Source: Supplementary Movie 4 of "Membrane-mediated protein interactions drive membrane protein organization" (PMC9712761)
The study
The authors use high-speed atomic force microscopy (HS-AFM) to study how a membrane protein behaves in lipid bilayers of controlled thickness. The protein is purified, unlabelled Escherichia coli water channel Aquaporin-Z (AqpZ), a tetramer, carrying the W14A mutation. It is packed into two-dimensional crystalline arrays with very little lipid and adsorbed on mica; lipid vesicles are then added and form a continuous bilayer around the arrays.

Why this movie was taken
It is one of several recordings at different magnifications in C18 (DOPC) lipid, here about 120 min after the continuous bilayer formed. No cells and no fluorescence: the image is surface topography, brighter meaning higher (the usual AFM convention; no colour scale is printed). Single panel, room temperature, in buffer. Stated imaging rate 1 frame/s, 0.5 nm/pixel; printed clock in seconds, 0 to 994. Only about half of the file's frames are distinct, so the true interval between images is uncertain. Scale bar 25 nm. The image field shifts within a black border.

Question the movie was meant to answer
What, if anything, happens to the AqpZ arrays and their edges over time in this bilayer?

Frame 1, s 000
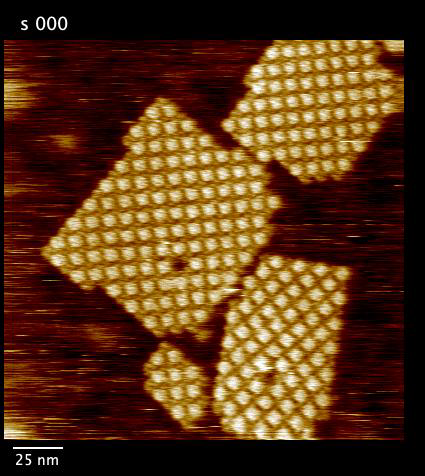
AqpZ is a tetrameric water channel of the *E. coli* inner membrane, with one water pore in each of its four subunits. Water flow is not measured here; the experiment asks how tetramers associate within a membrane. A tetramer at an array edge is held by direct protein contacts and by forces from the surrounding lipid, including the cost of deforming the bilayer if its hydrophobic thickness does not match the protein's. If thermal motion can break these bonds, tetramers should leave, diffuse through the DOPC and rebind, mostly at corners and kinks, where they have fewest neighbours.

At time zero, AqpZ is condensed into three large arrays and one small cluster of about ten tall protrusions, separated by lower DOPC membrane. AqpZ is known to reconstitute in both up and down orientations (PMC12412613). Each tall protrusion, about 8.5–8.7 nm from the next, is therefore probably one tetramer of one orientation, and the intermediate-height ground between protrusions probably holds the inverted ones, so an array contains roughly twice as many tetramers as protrusions. The central and upper lattices are parallel to within about a degree, while the lower-right array is turned by about 30°. Two arrays each lack one tall protrusion, so each contains a vacancy. Streaks and hazy patches in the surrounding membrane could be tetramers diffusing too fast to resolve, or scan noise. A single frame cannot show whether the edges exchange molecules.

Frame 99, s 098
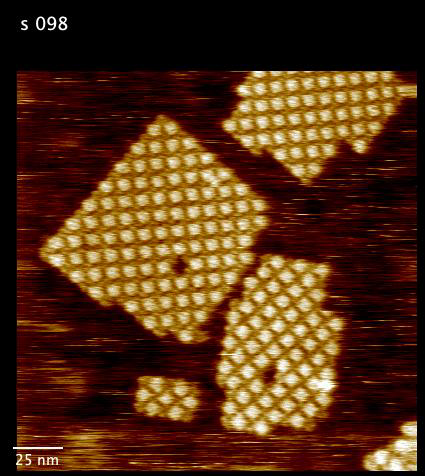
AqpZ tetramers are leaving and rejoining the array edges, while the interiors keep their order. The upper array's lower tip gains and loses units repeatedly, then a notch opens beside it. The central array loses its outermost row facing that neighbour, falling from about 110 to 102 tall protrusions, so a near-contact becomes a lipid-filled gap. The lower-right array sheds corner units and much of its lower end. Edge tetramers probably escape because they have fewer bonds; both vacancies persist, as free tetramers have no obvious route through the packed lattice to fill them.

The small cluster moves as a raft. It first loses outer units, from about ten tall protrusions to eight or nine by 56 s. Then, within one 2-s step, it jumps about 6 nm and its lattice turns by about 30°, leaving a compact rectangle of seven that stays put to 98 s. Mica therefore does not pin it rigidly, though remodelling during the turn or a push from the tip is possible. Its new lattice lies parallel to the lower-right array's, yet lipid still separates the two, so the match may be chance. Its shrinkage fits weaker retention in small clusters, but one case cannot establish ripening. The array appearing at the lower right entered as the field shifted.

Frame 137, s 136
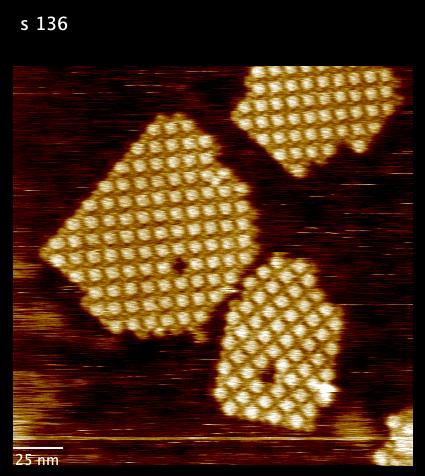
The small AqpZ cluster comes apart within about 8 s. Between 102 and 104 s the seven-protrusion raft jumps about 10 nm away from the central array without turning, which strengthens the case that it slides as one body. By 106 s it has lost one corner, by 108 s it is a bent chain of about five protrusions, and by 110 s it is gone. The chain leaves every member with only one or two neighbours, so complete dissolution is expected next, though the last piece could have diffused out of view, and tip disturbance is possible.

Between 108 and 112 s the central array gains about three units in register along the edge facing the lost cluster. By 136 s these and others have filled a notch and built a flatter lower border, consistent with released tetramers being captured at kinks, though their origin cannot be traced. The array's overall size hardly changes, because its right corner erodes as other edges fill, and the upper array's lower tip again loses and regains units. This is two-way exchange, with growth and loss depending on site. Both interior vacancies remain unfilled.

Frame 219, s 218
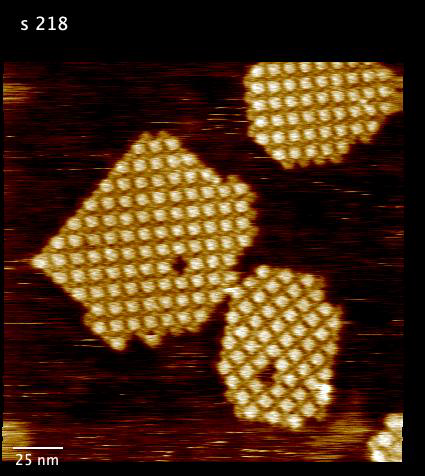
AqpZ tetramers continue to exchange at the edges, and the central array has now gained molecules on one side while losing them on another. Its apex facing away from the lost cluster first sharpens and the adjoining facet fills to a straight edge by 176 s. By 192 s that apex is blunt again, and the facet toward the upper array sheds outer units, leaving a step by 218 s. On the lower-left side, a new row of about four units appears between 192 and 204 s, starting beside an existing step. This favours growth at kinks, where an incoming tetramer meets two neighbours, though single captures are not resolved.

The smooth upper-left facet barely changes, probably because complete rows offer few weakly held units. The upper array loses its left corner, and the lower-right array gains and loses corner units. It nearly touches the central array, yet their lattices stay misaligned, so contact has not produced a merged crystal. Both vacancies persist, and no array clearly grows at another's expense.

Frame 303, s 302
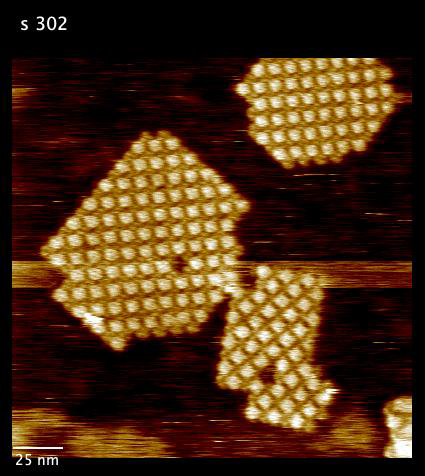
The lower-right AqpZ array is now losing tetramers faster than it regains them, mostly from one side. Its right-hand border is stable until 260 s, then loses several outer units by 274 s and more by 288 s, leaving a straight, stepped-back edge. Such bunched loss is probably cooperative: each departure exposes a neighbour at a kink, so a row unzips while the interior stays ordered. Exchange is still reversible, since the corner beside the central array empties by 246 s, refills by 260 s and empties again, and the lower end loses its left corner but partly rebuilds.

The central array also sheds units facing the upper array, leaving a sharper corner, and opens a notch near its left apex by 288 s after that border had filled. Because both arrays lose material, simple transfer between them is not supported. Both vacancies persist, even with edges eroding close to one. The full-width band at 302 s is a scan artefact.

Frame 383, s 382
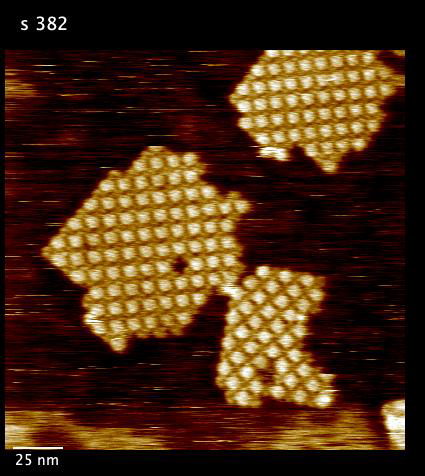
AqpZ exchange now reaches even the most complete edge, and the central array shrinks from about 95 to 86 tall protrusions. Its upper-left facet keeps its apex row until 380 s; at 382 s the three units of that row have gone together, within one 2-s step, leaving the facet stepped. Complete rows are therefore slow to erode rather than permanently stable, probably because a first loss must create the kinks from which more tetramers can escape. A tip disturbance could also remove several at once.

Elsewhere the same array loses units facing the upper array by 342 s and, apart from a brief outgrowth at 376 s, has not replaced them by 382 s. A notch in its lower border opens by 328 s and refills by 356 s, so captured tetramers re-enter in register. Its left apex is blunt at 368 s and rebuilt by 382 s, while the border below steps back.

The lower-right array loses its lower end between 342 and 356 s, then is cut into a waist on its right side by 382 s. Its vacancy now lies almost at the edge, yet remains unfilled. The upper array regains its left corner but opens a lower notch, so loss is not one-way.

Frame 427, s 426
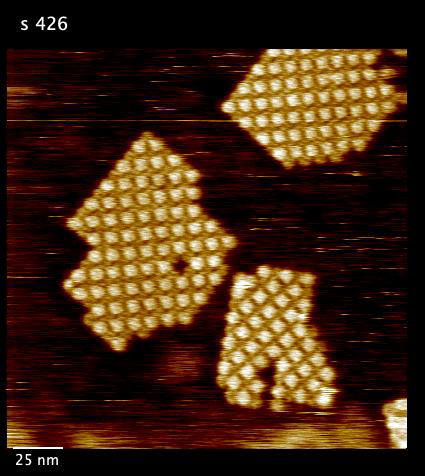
The central AqpZ array loses material quickly, falling from about 86 to 74 tall protrusions, although one edge heals. The left apex goes between 388 and 396 s, leaving by 404 s a notch between two corners that is still open at 426 s. Between 408 and 410 s, in a single 2-s step, it loses its projection toward the upper array and the units bridging to the lower-right array. Lipid now separates those two arrays again; their contact was weak and reversible. Several units leaving at once suggests cooperative loss, or a disturbance by the tip.

Against this trend, the apex is partly rebuilt by 388 s, blunts, and re-forms by 412 s, when the shorter upper-left facet is straight again along its former row and ends in a sharp corner that lasts to 426 s. The lost apex was therefore replaced in register, probably by tetramers captured at the kinks its loss had exposed.

In the lower-right array the waist largely refills, while the vacancy opens through the lower border into a cleft. It has joined the edge, where free tetramers could reach it, but has not filled. The central vacancy remains enclosed. The upper array fills its lower notch by 388 s.

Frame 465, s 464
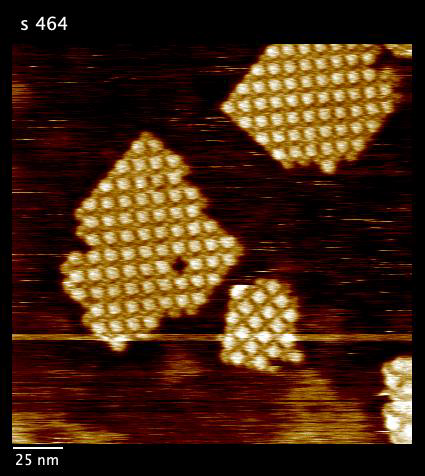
The lower-right AqpZ array breaks apart through its defect. The two lobes flanking the opened vacancy have more exposed edge, hence more weakly held tetramers. One erodes between 426 and 444 s, so the vacancy disappears by loss of its walls rather than by filling. The other narrows to about five tall protrusions joined to the array by a thin neck by 452 s and holds through 458 s.

The neck then fails and the lobe leaves as a raft. At 460 s it is detached and smeared, as if moving during the scan; at 462 s it is a compact piece about 27 nm from where it was attached, and at 464 s it is gone. In that last step the array at the edge of view extends by about 20 nm, more than the field shift, so the drifting raft was probably captured there, although that array itself may have moved and the tip may have helped break the neck. The parent array also loses outer units on its upper and right sides by 464 s.

The central array mostly turns over without net loss: its left apex rebuilds and blunts, while its left notch partly fills. Its enclosed vacancy persists. The upper array keeps a unit added to its lower border by 440 s.

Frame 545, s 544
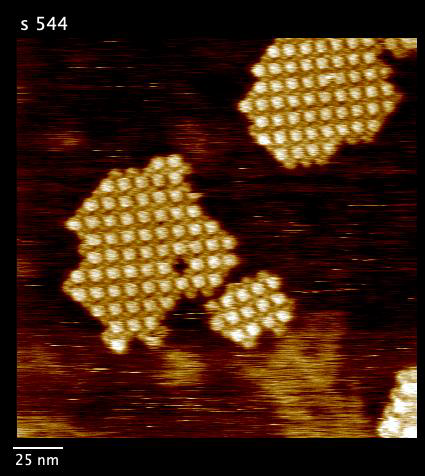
The shrunken lower-right AqpZ array now behaves like the small cluster lost earlier: it moves as a raft. It erodes at its upper-left corner by 492 s and its lower left by 516 s, then partly regains units by 532 s. Between 534 and 536 s its lattice turns by about 18° in one step, and by 544 s it has shifted roughly 9 nm toward the central array. The order inside it is kept, so the roughly 15 remaining tall protrusions probably slid together, helped by the smaller size, though some remodelling or a tip push is possible. At 540 s a short chain briefly bridges it to the central array, but the lattices do not align, so this is contact rather than fusion. The haze spreading into the vacated membrane may be mobile tetramers, but they are unresolved.

The central array keeps its apex through 516 s, loses it by 532 s, and falls from about 74 to 67 protrusions, mostly from its apex and the facet toward the upper array. Its left notch fills by 516 s and reopens. By 544 s a deep lower notch leaves only about one row below its still-unfilled vacancy. The upper array's left corner is gone by 508 s and has not regrown.

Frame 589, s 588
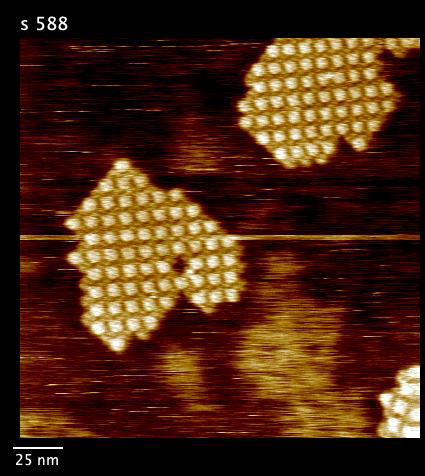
The lower-right AqpZ raft finishes dissolving, following the same course as the first small cluster. It turns back by about 15° by 552 s and changes orientation again by 564 s, so it is still free to rotate. It falls from about 15 tall protrusions to about nine by 560 s and seven by 566 s. It touches the central array's corner until 572 s without locking into register, then separates. At 580 s its last few units look smeared, probably because so small a raft moves during the scan, and by 582 s it is gone. Most of its loss was gradual, as expected if each departure leaves the rest less well held, though tip disturbance cannot be excluded.

In the very step in which it vanishes, the central array gains two units in register on the facing lobe, and a third by 584 s, building toward a straighter border at 588 s. Capture of released tetramers is plausible, because a similar gain accompanied the loss of the first cluster, but untraced. The same array rebuilds its apex yet loses its projection toward the upper array between 580 and 588 s, so exchange remains two-way. Its vacancy persists, barely separated from the lower notch.

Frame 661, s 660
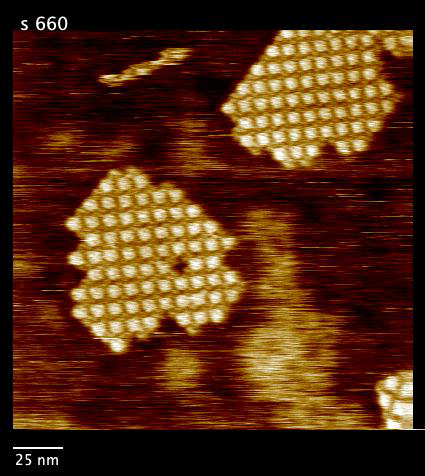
The two remaining AqpZ arrays now gain tetramers where earlier losses had left concave borders. The central array fills most of the deep notch below its vacancy between 588 and 624 s, in register, so two or more rows again separate the vacancy from the lipid. It also extends its lower-left side. An incoming tetramer touches several neighbours inside a notch, which probably makes capture there most stable. The apex, held by few neighbours, comes and goes repeatedly, and the right border loses a unit by 660 s. The upper array regains its left corner by 636 s. The vacancy still stays empty.

A small AqpZ raft also passes through the open membrane. A few units sit against the upper array's upper-left facet at 648–652 s and are gone at 654 s. A separate cluster then enters at the edge of view; by 656–658 s it is a group of a few resolved protrusions, and at 660 s it is drawn out into a slanted streak nearer the upper array, probably because it moves during the scan, by diffusion or tip drag. Whether it came from the units lost at 654 s cannot be told.

The haze keeps roughly the same place for over 70 s. Freely spreading tetramers should disperse, so if it is AqpZ, the molecules are confined or continually replenished.

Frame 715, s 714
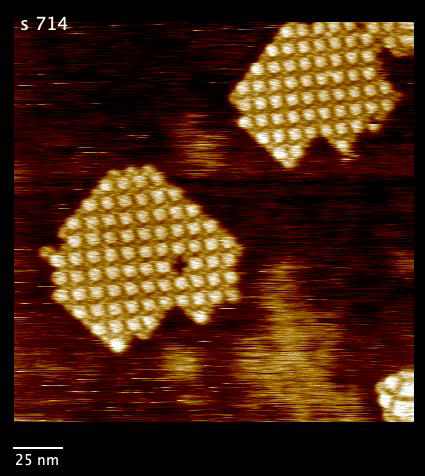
The central AqpZ array is gaining tetramers along its flanks while its corners keep turning over. Units fill the concave right border by 678 s, straightening it. On the left, an outgrowth appears by 696 s with a notch below it, and by 714 s units have filled that notch in register, extending a new outer row. This again favours capture where an incoming tetramer meets several neighbours. The apex projects outward at 678–688 s, then blunts by 696 s. The lower notch fills, leaving a stepped border, but a deep notch reopens between 704 and 714 s, so filled sites remain reversible. The enclosed vacancy stays empty.

The upper array loses outer units from its lower-left facet by 668 s, leaving a straight edge. A short row added near its left corner at 704 s is gone by 714 s, probably because such a row is weakly held.

The small mobile raft last appears at 664 s as a fragment of about two units, and by 666 s it has dissolved or left the view. The haze fluctuates but remains localized, so confinement or replenishment is still needed if it is AqpZ.

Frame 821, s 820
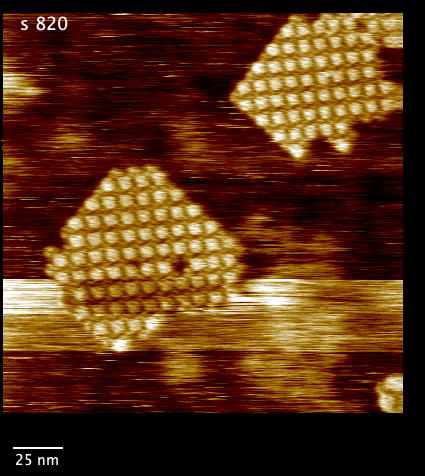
AqpZ tetramers keep exchanging at the array edges, and the central array's deep notch has healed. Units fill most of it in register by 732 s, after which the neighbouring lower tip is lost by 748 s, regrows by 802 s and is missing again at 820 s. The apex follows the same pattern: one unit stands out on its shoulder at 784 s, the apex is pointed at 802 s and blunt by 820 s. Recessed sites therefore hold tetramers longer here than exposed corners, probably because more neighbours bind them. The enclosed vacancy remains unfilled.

The upper array loses units from its lower-left facet, beginning near the left corner by 784 s and leaving a straight, stepped-back edge by 820 s, which fits a row unzipping from its end. Its lower prong disappears and returns.

The haze has now stayed in place for over 250 s, so a confined pool of AqpZ or a fixed membrane or support feature is likelier than freely dispersing tetramers. The band at 820 s is a scan artefact, making edges there less certain.

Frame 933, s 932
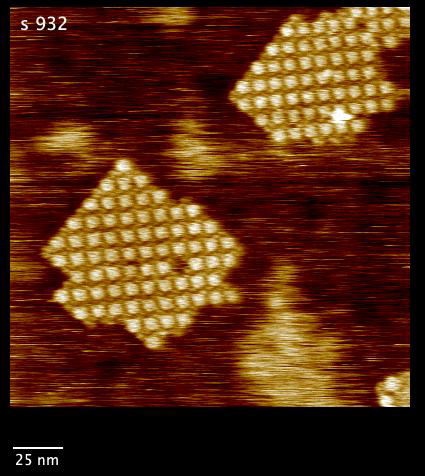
AqpZ tetramers are still exchanging, and the central array changes shape by losing molecules on one facet and adding them to another. Between 912 and 932 s its lower tip shifts about two lattice positions: outer units leave the lower-left side while others join, in register, beyond the old tip. Its apex sharpens, blunts and re-forms by 912 s, while the facet toward the upper array sheds units by 896 s and stays stepped. The enclosed vacancy remains empty.

The upper array replaces its two prongs with a straighter lower border. From 870 s a tall object sits at one site on it, probably adsorbed debris rather than AqpZ.

The haze spreads toward the central array's right corner at 896 s, retracts by 904 s, spreads again at 924 s and retracts by 928 s. This weakens the idea of an entirely fixed support feature and favours a mobile, confined population, possibly AqpZ. A brighter spot inside it barely moves, so something may be pinned there. These repeated expansions do not track the facet loss, so the source is untraced.

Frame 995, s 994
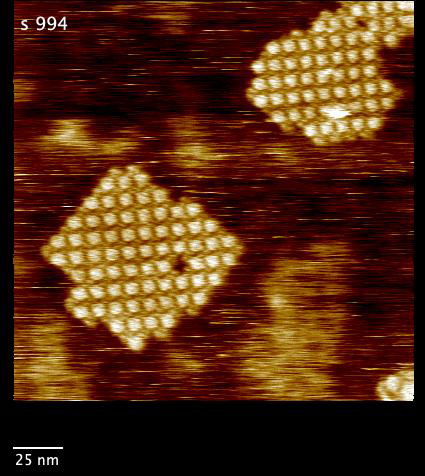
AqpZ ends the recording still exchanging tetramers at its edges, with its lattices intact. The central array loses a projecting unit on its lower right by 934 s, leaving a largely straight facet. Its apex tetramer is gone by 946 s, is back at 978 s and is gone again at 984 s. The lower tip flattens by 936 s, grows into a point by 968 s and is trimmed by 994 s, while the left notch fills at 952 s but reopens, so even a recessed site holds a tetramer only temporarily.

The upper array gains a short outgrowth of a few units on its lower border at 934 s; most of it is lost by 946 s, as expected for a chain whose members have few neighbours, and single units then come and go along that border. Its left corner is lost by 978 s.

A second hazy patch beside the central array's lower left is visible at 950 s, fades and strengthens again by 984 s, as that corner loses units. Released tetramers are a plausible source, but untraced.

Over 994 s both small rafts vanished while two larger arrays survived, and the central vacancy never filled. This suggests reversible binding at edges, with interiors held by more neighbours.

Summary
AqpZ tetramers appear to bind one another reversibly within the DOPC bilayer. Over the whole movie, a tall protrusion in the central array with one lattice neighbour was gone in the next image, 2 s later, about 16% of the time, with two neighbours about 3%, with three about 1%, and with four almost never. Empty sites touching three neighbours filled about four times more often than those touching one or two. Corners can therefore come and go between successive images, while interiors stay in register. AqpZ is known to insert both ways up (PMC12412613), so inverted tetramers probably lie between the protrusions counted here.

The small cluster turned by about 30° at 58 s, jumped at 104 s and broke up by 110 s. The lower-right array eroded from about 274 s, shed a lobe as a raft at 460–462 s, turned as a raft at 536 s and was gone by 582 s. The central array kept its lattice but fell from about 110 protrusions to 74 by 426 s and about 64 near 594 s, then fluctuated and ended near 68. Its vacancy never filled. Single free tetramers were not resolved, so the routes between arrays remain inferred.

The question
The arrays keep their internal order while their edges continually lose and regain units, and small arrays can slide, rotate, break and vanish. The movie answers this clearly. Regrowth in register shows that edge change is not simple one-way erosion: compare 382 with 412 s, and 588 with 624 s. The frames at 56–58 s, 102–110 s, 458–464 s and 534–582 s show raft movement and loss.

The movie answers only partly why this happens. The loss fractions are limited by the 2-s step; in a faster recording from the same study an apex unit left and returned within 1.5 s. The movie does not exclude tip effects, identify the persistent haze or show where released tetramers go. Without another lipid for comparison, it cannot show whether thickness mismatch sets bond strength. Ripening is unproven, since the large central array also shrank.

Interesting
1. The central vacancy stayed at one lattice site for 994 s, even when about one row separated it from lipid (544 s). Interior tetramers may rarely hop, or a low or damaged protein may occupy the site. Its persistence is certain, the cause is not. Dislodging single tetramers with the tip and timing refilling would test this.

2. Small rafts moved in sudden steps, while the central and upper arrays kept nearly fixed relative positions. As three pieces vanished (110, 464 and 582 s), a nearby array edge gained material in the same step or the next, which suggests recapture but does not trace it. Drag or contact with mica may increase with array size. Tracking many arrays at different scan forces and on a softer support would separate size from tip pushing.

3. The central array shrank mainly from one side. About 40 of its 50 lost lattice sites came from the facet toward the upper array, which retreated by about five rows, while the neighbouring upper-left facet's outermost row stayed in place. The asymmetry is clear, but its cause is unknown: it could be local tetramer supply, the row of kinks already exposed there, or the scan. Rotating the scan direction and following isolated arrays would separate these.

